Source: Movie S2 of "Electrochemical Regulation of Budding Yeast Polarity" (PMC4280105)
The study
The authors grow budding yeast (Saccharomyces cerevisiae) in microfluidic channels, apply external electric fields, and test whether and how electrical signals at the membrane bear on where cells polarize, when budding and when responding to mating pheromone.

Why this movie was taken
It is part of the basic description of pheromone-treated cells in a field. Haploid MATa wild-type cells (label "wt + alpha-f") are held in 1% low-melting agarose with uniform α-factor, a pheromone that makes cells grow a mating projection ("shmoo"). In the standard protocol α-factor is 50 µM, added 30 min before the field. Transmitted light (phase contrast in the matching figure), single panel, no fluorescent marker. The black arrow at upper left presumably shows the field direction (by convention anode to cathode), but the caption does not say so. Field strength is not given for the movie; the matching figure uses 50 V/cm. Ten frames; the clock (hours:minutes) runs from 00:00 to 03:00, about 20 min per frame if evenly spaced, though the caption says 160 min elapsed. No scale bar.

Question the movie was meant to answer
In uniform α-factor, does an electric field affect where on the cell surface growth occurs, and if so, how is it oriented relative to the field?

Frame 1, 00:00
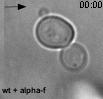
Two haploid MATa yeast cells lie in contact in agarose, probably a mother and daughter, with pheromone on all sides and no obvious outgrowth yet. From other work, α-factor binds the receptor Ste2 and frees Gβγ, which drives a MAPK cascade that arrests cells in G1 and, through Far1 and Cdc24, recruits active Cdc42 to one patch of membrane. Actin cables then bring secretory vesicles there, and turgor pushes out the newly remodelled wall as a mating projection. Normally a pheromone gradient guides this site; in uniform pheromone, internal landmarks such as the last bud site, or chance, tend to choose it.

The field adds an outside direction. It should shift membrane potential oppositely on the two facing sides, depolarizing the cathode side (ahead of the arrow, if it follows convention) and hyperpolarizing the anode side, so the cell may have to weigh this cue against its landmarks.

For now the larger cell is a smooth oval, slightly narrower toward the cathode side, which could be ordinary cell shape or the start of polarized growth. Its smaller neighbour is round and unpolarized. A faint small body touches the larger cell's anode-side shoulder; it could be a small bud or just debris, so I would not call it growth yet.

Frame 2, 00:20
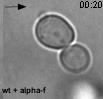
The pair still shows no mating projection, and what growth there is looks spread around the surface. The smaller cell appears broader yet stays round, as expected if vesicle delivery and wall expansion are not yet focused on one Cdc42 patch. Some of that gain may be focus, since its edge is also sharper now, so I would not put a rate on it.

The larger cell's outline is now interrupted where the two meet, which resembles an open mother-bud neck. It was unbroken there at 00:00, though, and a finished wall would not normally reopen, so overlap or focus is the likelier reason. Close contact still fits a mother with her daughter, but it does not tell us whether they have finished separating. From other work, cells already past Start when pheromone arrives finish division before arresting in G1 and shmooing, which could explain a delay here, though slow polarity-site selection could too.

The larger cell keeps its blunt oval, with no tip toward either electrode, so the field has not visibly directed growth. The small body on its anode-side shoulder has nearly vanished from view rather than enlarging, making debris likelier than a bud.

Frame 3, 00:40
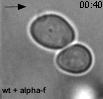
The larger cell has started to grow unevenly. Its anode-facing end (if the arrow runs anode to cathode) has pushed outward by roughly an eighth of the cell's length, while its cathode-facing side has hardly moved. Because the opposite side stayed put, a simple shift or focus change is unlikely. Vesicle delivery and wall remodelling are probably becoming concentrated on the side where the field should hyperpolarize the membrane. The bulge is still broad, so the Cdc42 zone may be wide or wandering, and this is not yet a clear shmoo. It also lies away from the neighbour, so a distal landmark could explain it as well as the field.

An unbroken boundary separates the two cells again, as it did at the start. This is compatible with finished septation and with both being free to respond to pheromone, but the gap at 00:20 shows that this line comes and goes with focus, so it does not date the separation. The smaller cell is no longer round: it widens at both ends, more toward the anode, and flattens against its partner.

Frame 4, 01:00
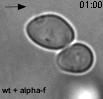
The larger cell keeps growing at the same place, so its polarity site now looks maintained rather than wandering. Its anode-facing end has advanced by about 8% of the cell's length, less than the eighth gained in the previous interval, while its cathode side and flanks barely moved. That end is also tapering, as expected if Cdc42-directed vesicle delivery and wall softening are narrowing to a smaller cap that turgor pushes out. It is an early, broad projection, without a shmoo neck yet.

The site lies away from the neighbour. I earlier offered a distal landmark as an explanation, but haploid landmarks are normally axial, favouring a site beside the last division (PMC10617600), so that alternative is weaker. One cell still cannot exclude chance.

The smaller cell has not clearly advanced toward the anode: that end has lost edge contrast and an inner line appears, so it may be thinning or bulging out of the focal plane. Its cathode-facing side, which stays sharp, moved out by about 4% of its length. It is growing, but its direction is undecided.

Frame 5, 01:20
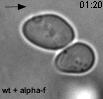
The larger cell is still adding surface at its original site, with no sign of slowing. Its anode-facing end (if the arrow follows convention) moved out by a further 8% or so of cell length, while the cathode-facing end stayed in place. Three successive intervals of growth there suggest a stable Cdc42 patch, probably held by positive feedback through Bem1 and Cdc24 and fed by secretory vesicles along actin. The tip remains blunt and egg-like, with no shmoo neck, so the growth cap is probably still broad.

The smaller cell is now lengthening roughly along the field. Its anode-facing end has regained a crisp edge and lies slightly farther out, which favours real bulging over thinning there. Its cathode-facing side also advanced by a similar small amount, so growth is not yet committed to one pole. Dark granules have appeared inside it, but their identity cannot be told without a marker. Anode-directed growth is therefore convincing in one cell and only tentative in the other.

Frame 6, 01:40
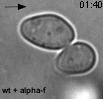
The larger cell is still growing from the same anode-facing end (taking the arrow as anode to cathode), but more slowly: the tip advanced about 4-5% of cell length, roughly half the last step, while the cathode-facing end held still. The flank behind the tip is straighter and the end more tapered, so the Cdc42-directed growth cap is probably narrowing even as net extension slows. One short interval cannot separate a real slowdown from uneven delivery of vesicles. There is still no shmoo neck.

The smaller cell's anode-facing end is faint again and cannot be placed well enough to say whether the bulge there grew; tilt or growth out of focus remains possible. Its sharper cathode-facing side crept out by 2-3% of its length. Since 00:40 that side has gained about a tenth of the cell's length, at least as much as can be seen at the other end, so this cell is enlarging without a committed pole.

The boundary between the cells has opened again, as it did at 00:20. Separated cytoplasms would not normally rejoin, so overlap or focus probably explains it.

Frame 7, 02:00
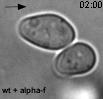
The larger cell is still putting its new surface at the same anode-facing end (arrow taken as anode to cathode), and what can be seen of it is little. The tip gained about 3% of cell length, against 4-5% before and about 8% earlier, but its edge has lost about half its contrast, so some growth may be tilting out of focus and this step cannot be taken as a real slowdown. The flanks behind the tip are straighter and converge more, consistent with Cdc42-guided vesicle delivery being confined to a smaller cap, yet there is still no shmoo neck.

The smaller cell's growth is now tipping toward the anode. That end sits slightly farther out, with a double contour, while its cathode-facing side, which had been creeping outward, has barely moved. Out-of-focus bulging at the anode-facing end is the likeliest reading, but that edge has come and gone before, so it remains tentative.

The boundary between the cells is continuous again, supporting focus or overlap rather than a real reopening of their connection.

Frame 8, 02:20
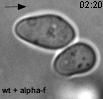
Both cells now appear to be building surface toward the anode (arrow taken as anode to cathode). The larger cell's tip advanced about 7% of cell length while its cathode-facing end stayed put. The tip's edge is sharp again, so part of this step is probably growth that focus hid at 02:00, although stop-and-go vesicle delivery is also possible. Averaged since 01:40, it gained 4-5% per interval, the same pace as just before. The flanks behind the tip are nearly straight and the cell is becoming pear-shaped, as expected if a stable Cdc42 cap adds new membrane and wall only at the end. A true shmoo neck is still missing.

The smaller cell's anode-facing end has replaced its double contour with one clear edge, slightly farther out, and its outer flank dips inward just behind it. That shoulder makes a broad, early projection more likely than a focus effect. Its cathode side did not move. The new surface lies about 35° off the anode direction and about a quarter turn around the cell from the contact with its partner, so an axial landmark, which would favour a site right beside the contact, does not obviously explain it. The larger cell's site, farther still from the contact, fits that explanation less well.

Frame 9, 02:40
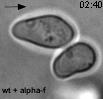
The larger cell is now forming a recognisable mating projection. Its anode-facing tip (arrow taken as anode to cathode) advanced about 5% of cell length. A focus change drew the rest of its outline slightly inward, so focus cannot explain that gain. The flank on the partner's side has turned concave behind the tip, and the opposite flank shows a slight dip: the first hint of a shmoo neck. This is what a narrowed Cdc42 cap should produce, with vesicles delivered and wall softened only at the tip while the wall behind it stiffens.

The smaller cell's shoulder has deepened into a clear waist, confirming a broad projection. Its newest growth, however, is mostly on the side of that end away from its partner, at an angle to the field, while its cathode-facing end stayed put. Contact with the partner may be blocking or deflecting it, or its polarity site may have shifted. Both cells therefore grow from their anode-facing halves, but alignment is looser in the smaller one.

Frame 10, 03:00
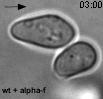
The larger cell gains little visible length in this interval, though it has probably not stopped. Its anode-facing tip (arrow taken as anode to cathode) sits about 2% of cell length farther out, and its cathode-facing end moved out by 1-2%, so a focus change could account for much of both. That cathode-facing end has only returned to where it lay at 02:20, however, while the tip is about 7% of cell length beyond its position then, so growth over the last 40 minutes was real and at one end. A very shallow waist remains on both flanks behind the tip: the cell is a broad, pear-shaped projection with only the start of a shmoo neck.

The smaller cell's waist has flattened and its anode-facing edge has faded and drawn slightly inward. A walled cell seldom retracts like this, so tilt or focus is likelier. The end still reaches a little farther than at 02:20, before the waist deepened, so the broad, oblique projection probably persists and only its sharp outline at 02:40 is lost.

Over three hours, the larger cell kept one growth site facing the anode in uniform pheromone, as expected if the field biases where Cdc42 settles. Only many cells with a no-field control could exclude chance.

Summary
Α-factor arrests MATa cells in G1 and turns growth from budding to a mating projection: receptor-released Gβγ recruits active Cdc42 to one patch, secretion focuses there, and turgor pushes out the softened wall. Uniform pheromone gives no direction, leaving landmarks, chance or the field to choose the site. That pathway is known from other work; this movie shows only cell shape.

Neither cell made a convincing bud in three hours, consistent with arrest. At 00:20 neither was clearly polarized. By 00:40 the larger cell had bulged opposite the arrow, and it kept that site, slowing after 01:20 with uneven steps. It ended about two-thirds longer but hardly wider, so insertion was focused at one end. It became a broad pear with only a very shallow waist.

The smaller cell responded later and less sharply. From 00:40 to 01:40 its visible gain was mostly on the cathode-facing side, though its anode-facing edge was too faint to follow well. From 01:40 to 02:40 the cathode-facing side stood still and it built a broad projection from its anode-facing half, about 40° off the field and away from its partner. Focus blurred this end at 03:00.

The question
The movie answers this partly. The larger cell grew from one end, nearly parallel to the field and against the arrow. The arrow points anode to cathode in the study's companion movies that label both electrodes, so this is almost certainly growth toward the anode. The frames from 00:40 to 02:20 show it best: the tip advances while the cathode-facing end stays put. The smaller cell gives weaker support: its late projection is on the anode-facing half but oblique, after an hour in which growth was not aligned with the anode. Two touching cells are consistent with the field choosing the site but cannot prove it. Companion movies strengthen the case: other wild-type cells in a field also shmoo toward the anode, and a cell whose field was reversed started a second projection facing the new anode. The remaining need is many cells with a no-field control.

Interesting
1. The larger cell's new surface was centred close to the field line from its first bulge, although the cell's long axis was then tilted by about 15°; that axis later turned to lie along the field. So the field, rather than cell shape, may have set the site. Confidence is low, since the tilt is small. Imaging a Cdc42-GTP reporter in cells elongated across the field would test it.

2. The larger projection stayed broad, with almost no neck, despite long growth. The field may widen the Cdc42 cap, or agarose may resist a narrow tip, but in the field-reversal movie another cell in α-factor and a field made a narrower projection with a clear waist, so a field alone does not prevent one. The shape is fairly certain, the cause is not. Comparing cap and tip widths across field strengths and gel stiffness would separate these.

3. Neither projection formed right beside the contact between the cells. If they are mother and daughter, the axial landmark was not used in either, although such marks can direct shmoos at very high pheromone (PMC4831791). The field may have overridden it, while contact or cell age delayed and deflected the smaller cell. Confidence is low. Isolated cells, bud-scar staining and landmark mutants such as *rsr1Δ* would test this.

